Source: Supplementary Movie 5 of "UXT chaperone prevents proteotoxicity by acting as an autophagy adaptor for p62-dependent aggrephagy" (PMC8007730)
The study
The authors inject RNA encoding GFP-tagged mutant human SOD1, linked to familial ALS, into the two dorsal blastomeres of Xenopus tropicalis embryos, which give rise to the central nervous system. They then test motor function by touching the tadpoles and ask whether the chaperone UXT and the autophagy receptor p62 affect it.

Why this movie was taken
It is an example of one tadpole expressing SOD1(A4V). Each animal sits in a well of a 24-well plate under a dissection microscope with a video camera and is touched on the tail with the tip of a plastic microloader, the pale rod in the frames. The view is ordinary light with no fluorescent marker shown. It is a single panel: the first frame shows a wide view of the well, the last a close view of the tadpole. A category label is printed above the picture. The developmental stage of this animal, the frame interval and the scale are not given.

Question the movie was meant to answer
How does this tadpole respond to touch, and what movement, if any, can be seen in its body?

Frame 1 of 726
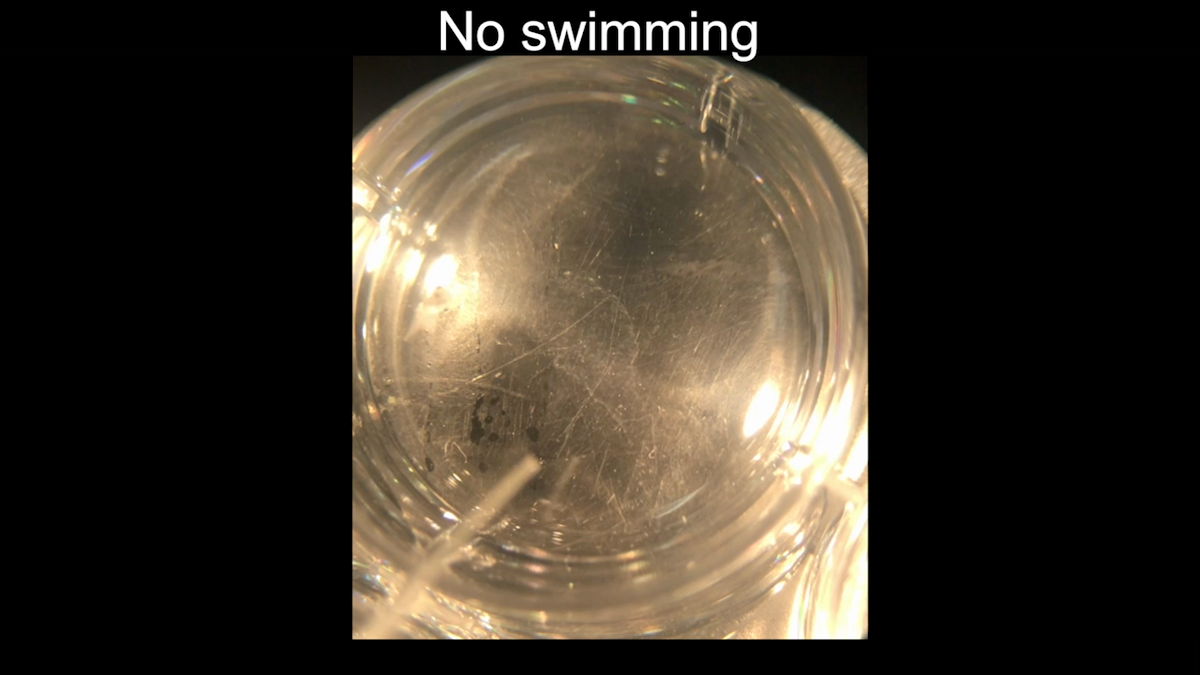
The system under test is the escape circuit of a Xenopus tropicalis tadpole. In normal Xenopus tadpoles, touching the tail excites mechanosensory neurons in the skin. These drive spinal interneurons, and the hindbrain helps sustain the response. Motor neurons then release acetylcholine onto the segmented trunk and tail muscle, and alternating left-right contractions push the animal forward. A touch therefore tests the whole chain, from skin to muscle.

This animal received RNA for GFP-tagged SOD1(A4V) in the two dorsal blastomeres, so its brain and spinal cord should carry most of the mutant protein. SOD1(A4V) misfolds and aggregates, and could impair motor neurons, their axons or their synapses. Lost swimming alone would not say which link failed, since sensory, muscle or general developmental defects could look similar. Any twitch or heartbeat would help separate a motor deficit from a dying animal.

At this moment the system appears to be unstimulated: the microloader tip reaches into the well, but no contact with a tail can be seen. I cannot confidently distinguish the tadpole from the marks on the well floor at this magnification, so its posture and viability are unknown. The "No swimming" label is the authors' classification; a single frame cannot test it.

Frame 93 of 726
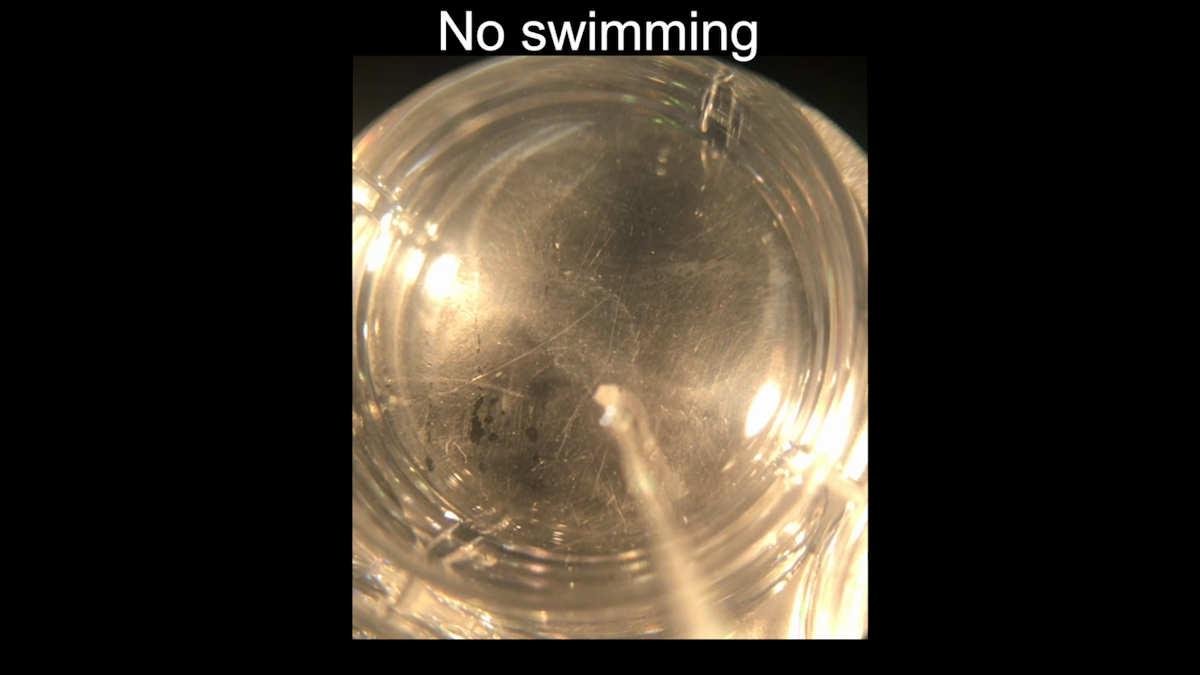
The tadpole is probably being moved passively here, with no swimming of its own that I can identify. A compact pale body, most likely the animal, lay in the glare beside the well wall. This refines my earlier note, in which I could not place it. The microloader reaches that spot, and the body then appears near the centre of the well, close to the tip. It shifts a little further as the rod withdraws, then stays almost in place until the rod returns to it. Travel that follows the rod fits pushing or dragged water better than propulsion, which needs alternating left-right contractions of the tail muscle.

No body bend or tail beat is resolved, but a brief twitch could be missed at this magnification. Contact with the tail specifically is also not clear, so this is not yet a clean test of the touch reflex. A spinal motor failure caused by SOD1(A4V) remains possible, as do sensory loss, weak muscle or poor general health.

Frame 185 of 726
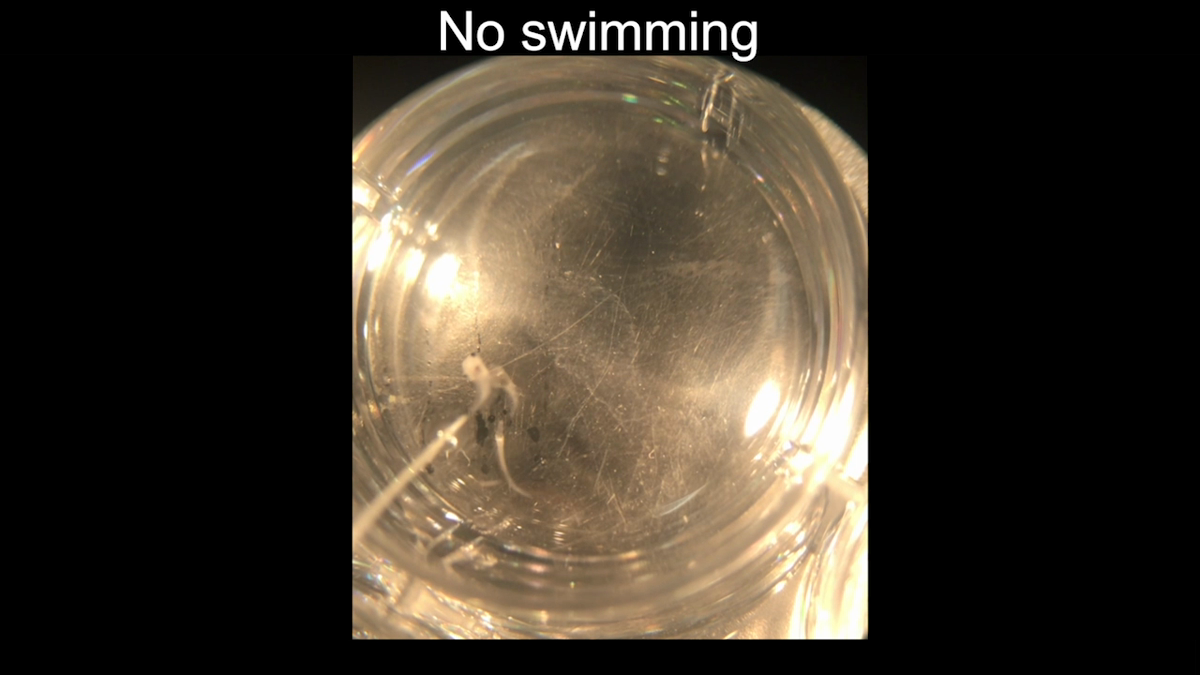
The tadpole is still not swimming away, and its displacements again fit passive transport. The compact pale body does prove to be the animal: a head and a tapering, curved tail are now visible, and the similar shape beside it is probably its reflection, since the rod is doubled too. After the rod reaches the body, the tadpole lies a short distance away. It turns as the rod withdraws, then almost holds its place and posture, with no visible alternating tail beats.

When the rod returns close to the tail, the tail bends more tightly, with its tip toward the rod, while the head moves little. That could be a one-sided contraction of the trunk and tail muscle, meaning some neuromuscular output survives without the left-right rhythm needed for propulsion. It could equally be the rod bending a limp tail. A bend repeated without contact would tell these apart; a curved resting tail could also reflect abnormal development.

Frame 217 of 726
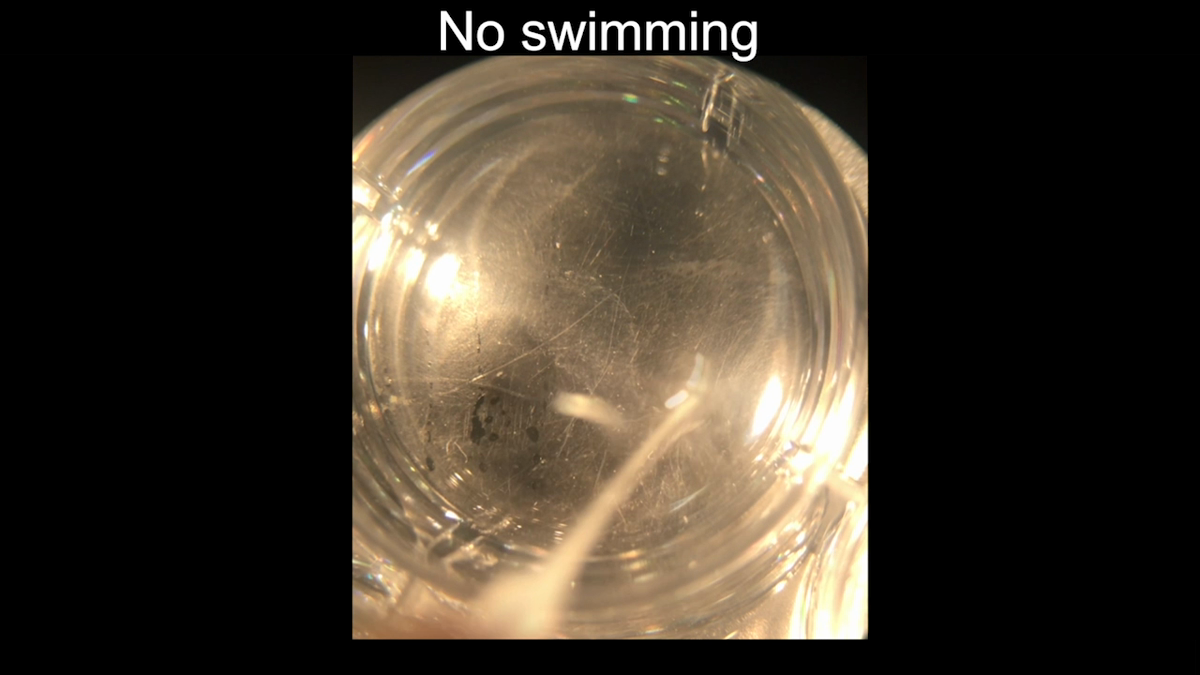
The tadpole still gives no escape response, even though the rod now works close alongside its trunk and tail. While the rod moves slowly, the head shifts and tilts only slightly and the tail stays curved to one side, with no switch to the opposite side. That persistence weakens the idea of a reflex contraction in my last note: the curve is more likely a resting posture, perhaps from unequal muscle tone or abnormal development.

The tadpole is then carried quickly by about one body length, but only as the rod sweeps the same way. The bulky head end appears to trail, with the narrower end toward the rod, although motion blur makes this uncertain. Swimming would drive the animal head-first, so being towed or carried in the rod's wake is the better explanation. The escape circuit is evidently not producing propulsion, but whether touch fails to excite it, motor neurons fail to drive muscle, or the animal is moribund remains open.

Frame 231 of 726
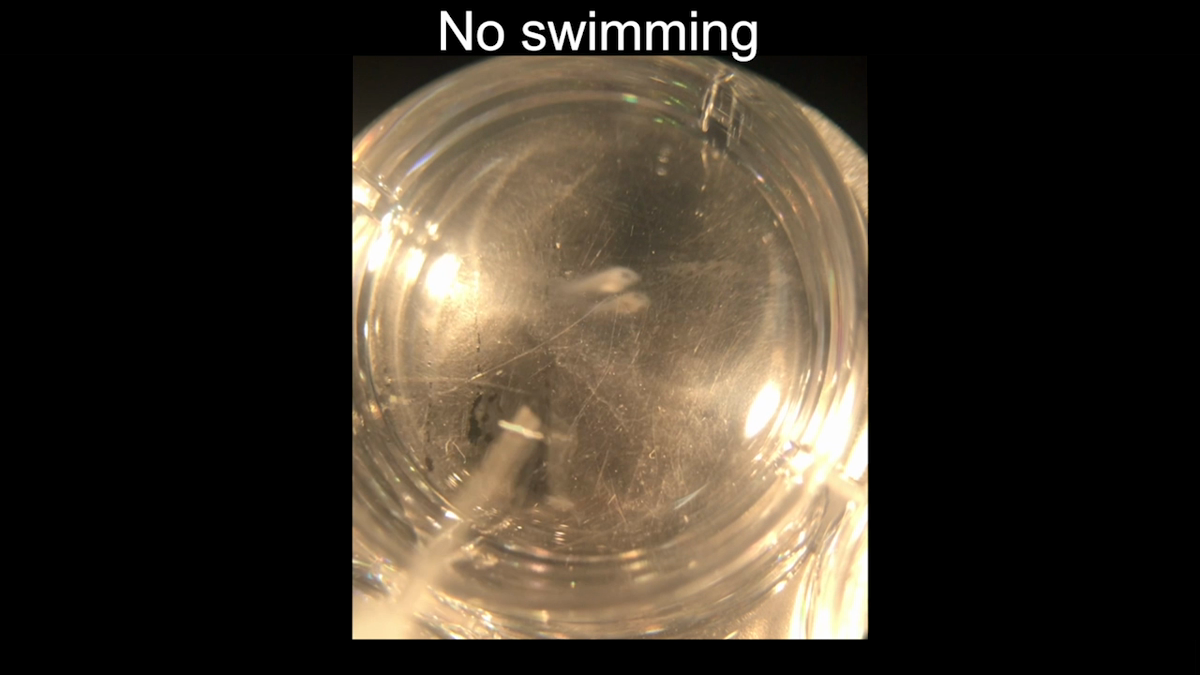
The tadpole is being carried by swirling water, with no sign of its own propulsion. As the rod sweeps round the well, the animal follows in the same direction along a curved path and turns through about half a circle. The tapering tail leads and the bulky head trails all the way, which strengthens the earlier towing interpretation because tail-beat swimming drives a tadpole head-first. It keeps drifting backward after the rod has moved well clear, as expected while stirred water still circulates.

A touch-evoked coil could also reverse the body, but this turn is gradual and tracks the orbit, and no tight C-bend or alternating tail beat is resolved. The body now looks straighter than before, so the resting curve I proposed is probably not rigid.

The animal also makes no visible effort to correct its heading in the flow. That fits weak motor output from the SOD1(A4V)-expressing nervous system, but sensory loss or poor general health would look the same.

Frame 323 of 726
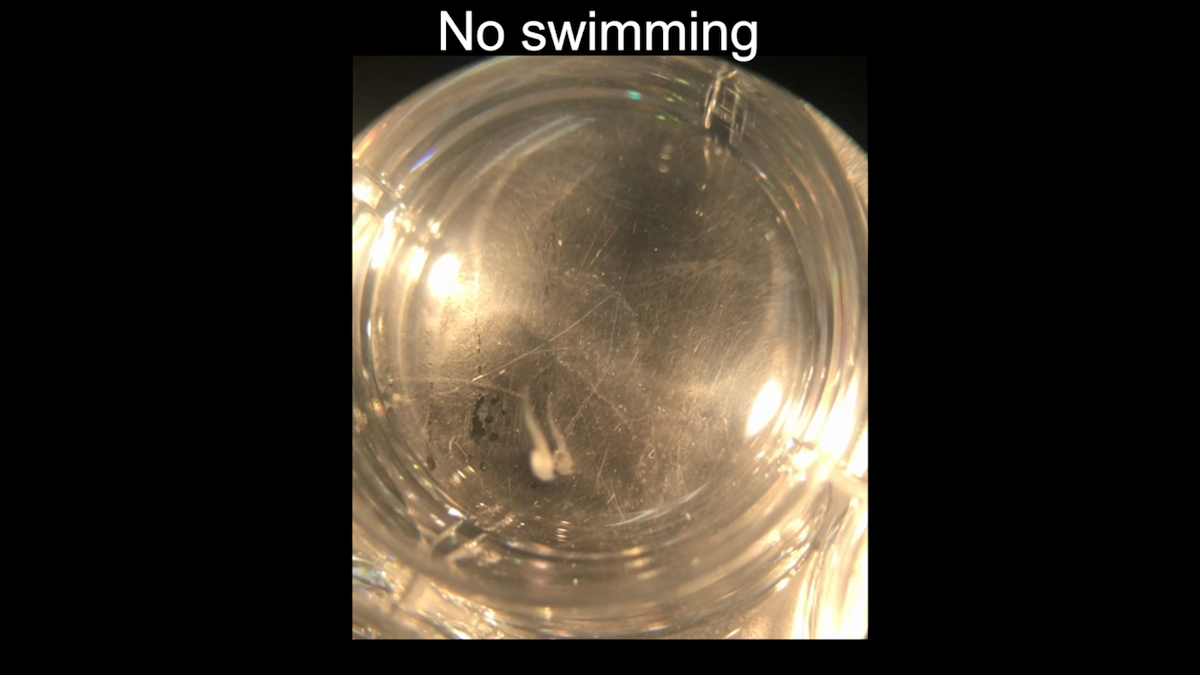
The tadpole still shows no recognisable escape swimming, even when the rod appears to meet its trunk just behind the head, the clearest contact so far. It is first carried round the well, and after contact it is displaced about a body length, with its long axis turned only modestly. It then swings round until its head points toward the near wall. Once the rod has left the well, the animal drifts a short way, mostly sideways, and turns slightly in the same sense as the earlier orbit. Residual swirl explains this better than head-first propulsion.

The tail stays gently curved, with no alternating bends or tight C-bend visible, so the spinal circuit is probably not delivering effective rhythmic drive to the muscle. The displacement after contact was fast and blurred, so it could hide one brief contraction. Because the contact was on the trunk, it does not test tail sensation, and failed sensory input, motor output, muscle or general health remain possible causes.

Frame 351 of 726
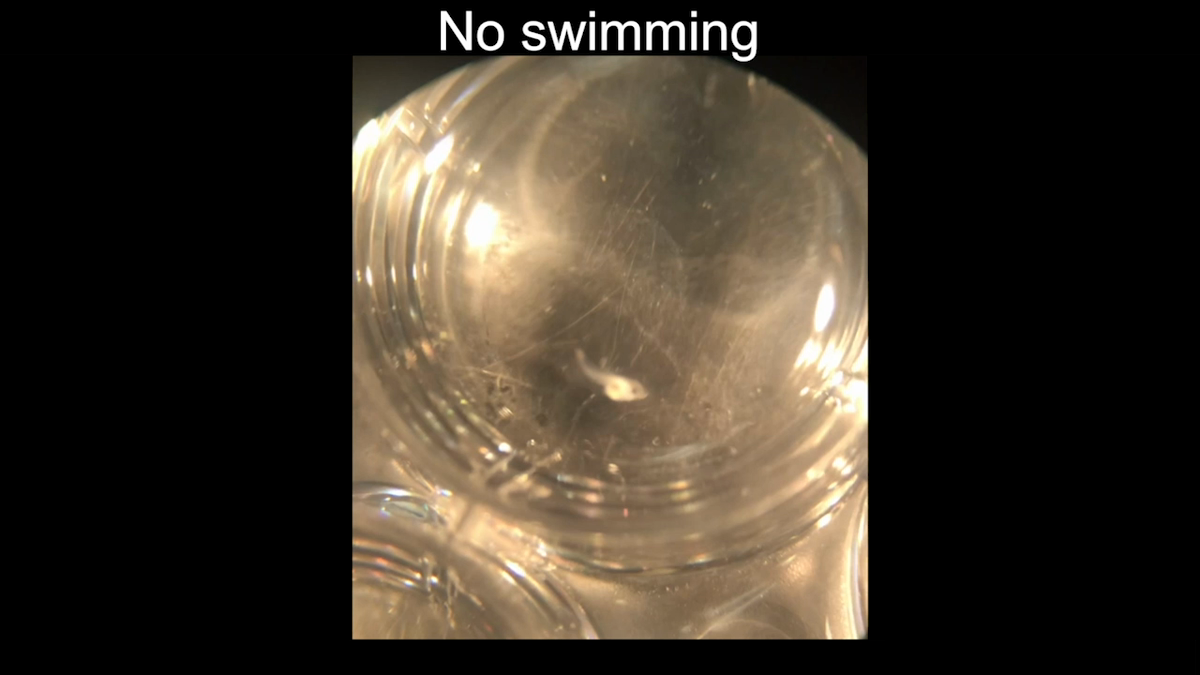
The tadpole is still turning passively, with no sign that its spinal circuit is driving the muscle. With no rod in the well, its body swings smoothly through roughly 40-50 degrees, in the same sense as before. The turn is fastest at first and then slower, as expected if residual swirl is fading. Its tail keeps a gentle curve to the same side, with no beat or coil to power the turn. The apparent shift at the end is mostly the view moving, so it is not evidence of swimming.

The animal now shows a small head with a probable dark eye in front of a pale belly. The bulk I called the head is therefore mostly trunk, probably rich in yolk. A recognisable head argues against gross loss of the front end, but not against subtler neural defects. Because nothing touched it, this quiet period tests only spontaneous movement. Healthy *Xenopus* tadpoles also rest for long periods, so stillness here does not localise the SOD1(A4V) defect or show viability.

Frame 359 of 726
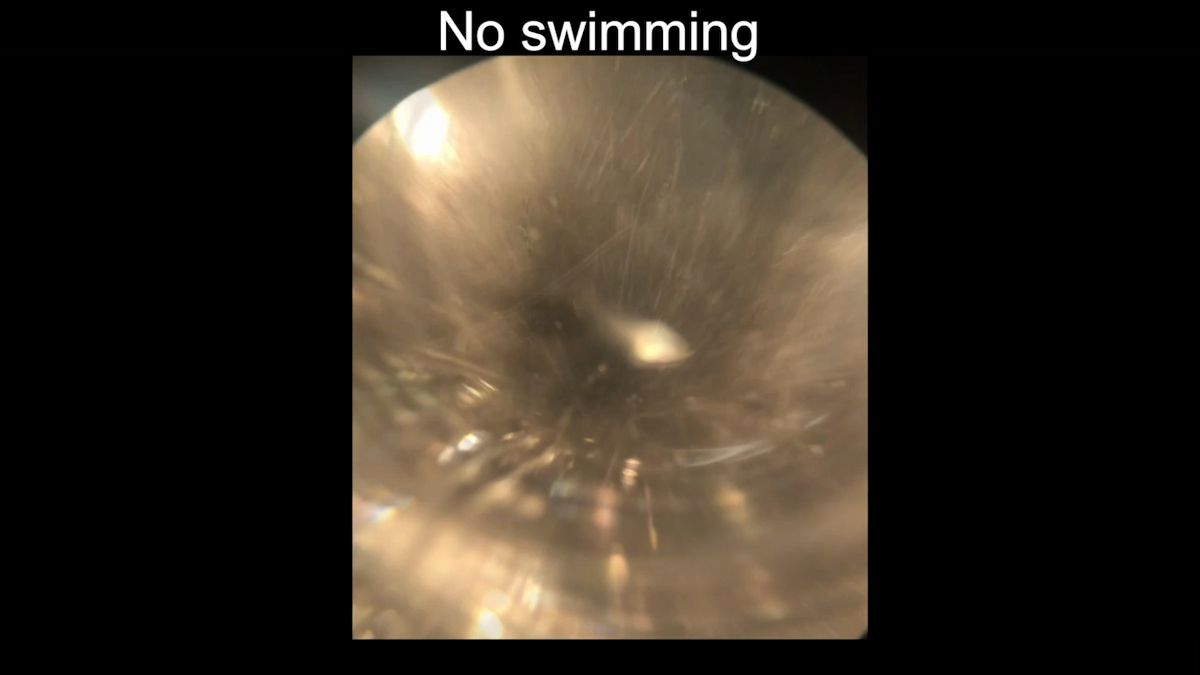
The tadpole shows no movement of its own that can be identified here. The enlargement comes from the camera zooming in, and what little turning can be read continues slowly in the same sense as before. With the rod out of the well, a slow continuation is what fading water swirl would produce, and nothing adds active propulsion to it.

The tail looks straighter and fainter toward its tip, but focus is being lost during the zoom, so this cannot be read as muscle relaxing or contracting. No coil or side-to-side beat is evident, although a small twitch would be hidden by the blur.

The interval therefore adds nothing about where SOD1(A4V) might interrupt the touch circuit. A sharper close view could be more informative: small local contractions, if present, would show that some muscle can still be activated even though coordinated swimming fails.

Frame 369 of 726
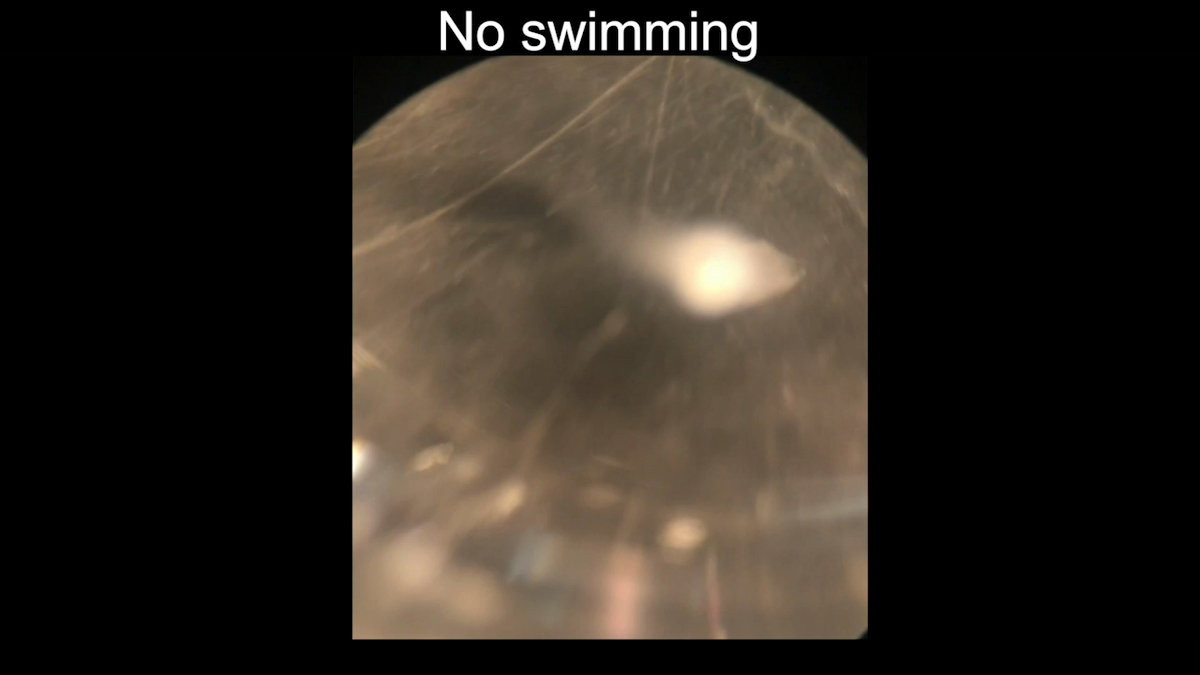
The tadpole makes no swimming beat or coil that I can identify, but it is not quite at rest. Its head, broad trunk and tail swing together by roughly another 10 degrees in the same sense as the earlier turn, while its growing size comes from the zoom. A body that turns as one piece, without bending, fits residual water swirl better than muscle. With the rod away, nothing is deliberately exciting the touch circuit, so this shows only a lack of obvious spontaneous swimming and is not another failed escape.

The pale, swollen trunk now stands out from the narrower head and tail, which supports the earlier reading of a yolk-rich belly. If so, the animal is probably still living on maternal reserves, although swelling from fluid or abnormal development could look similar.

The animal is still out of focus, even as scratches in the well sharpen, so muscle twitches, heartbeat and the fainter tail tip cannot be judged. Viability, and any residual motor neuron output despite SOD1(A4V), therefore remain unresolved.

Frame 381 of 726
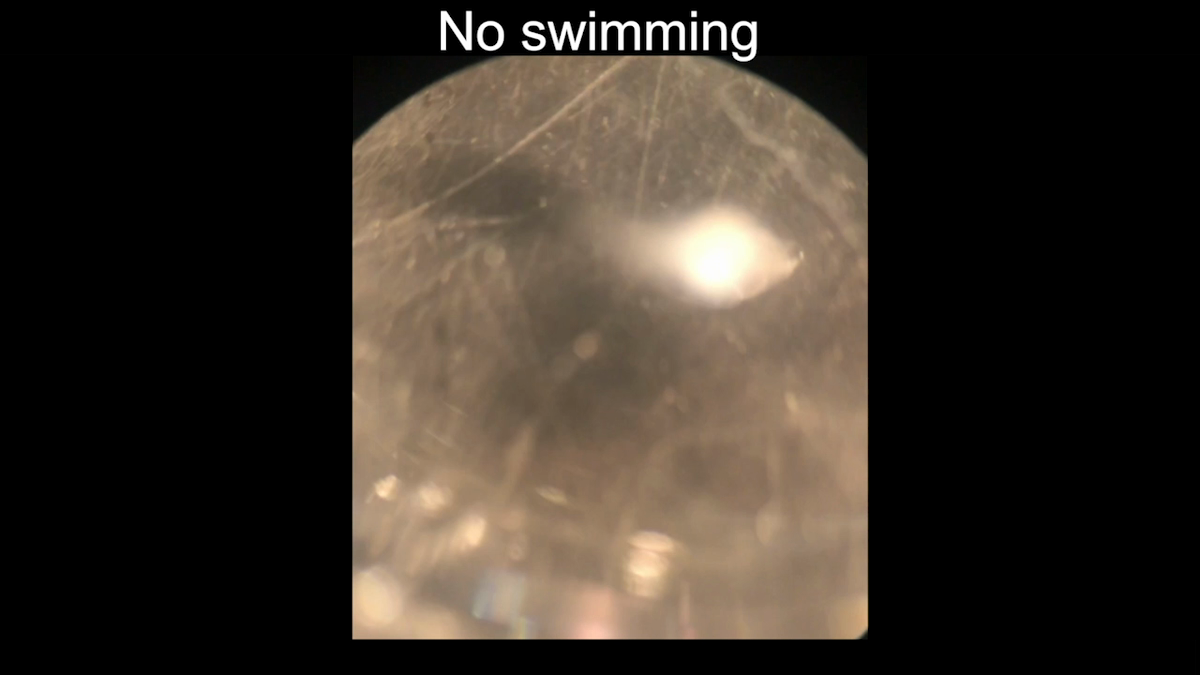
The tadpole still turns very slowly, by under 10 degrees across this interval, in the same sense as before, and it neither coils nor beats its tail. The marks in the well keep their orientation, so the turn belongs to the animal, whereas most of its small shifts in position are shared with the marks and come from the camera. The earlier water swirl is probably still fading, and the animal has added no sustained spontaneous swimming to it.

This is still an unstimulated period, so it tells us about resting motor output and not about the touch reflex. A healthy *Xenopus* tadpole may also lie still between touches.

The belly looks brighter only because it is overexposed while the animal stays out of focus. That hides any heartbeat or fine muscle twitch and makes the distal tail unreadable. Whether motor neurons expressing SOD1(A4V) can still activate some muscle fibres without producing a swimming rhythm therefore stays open.

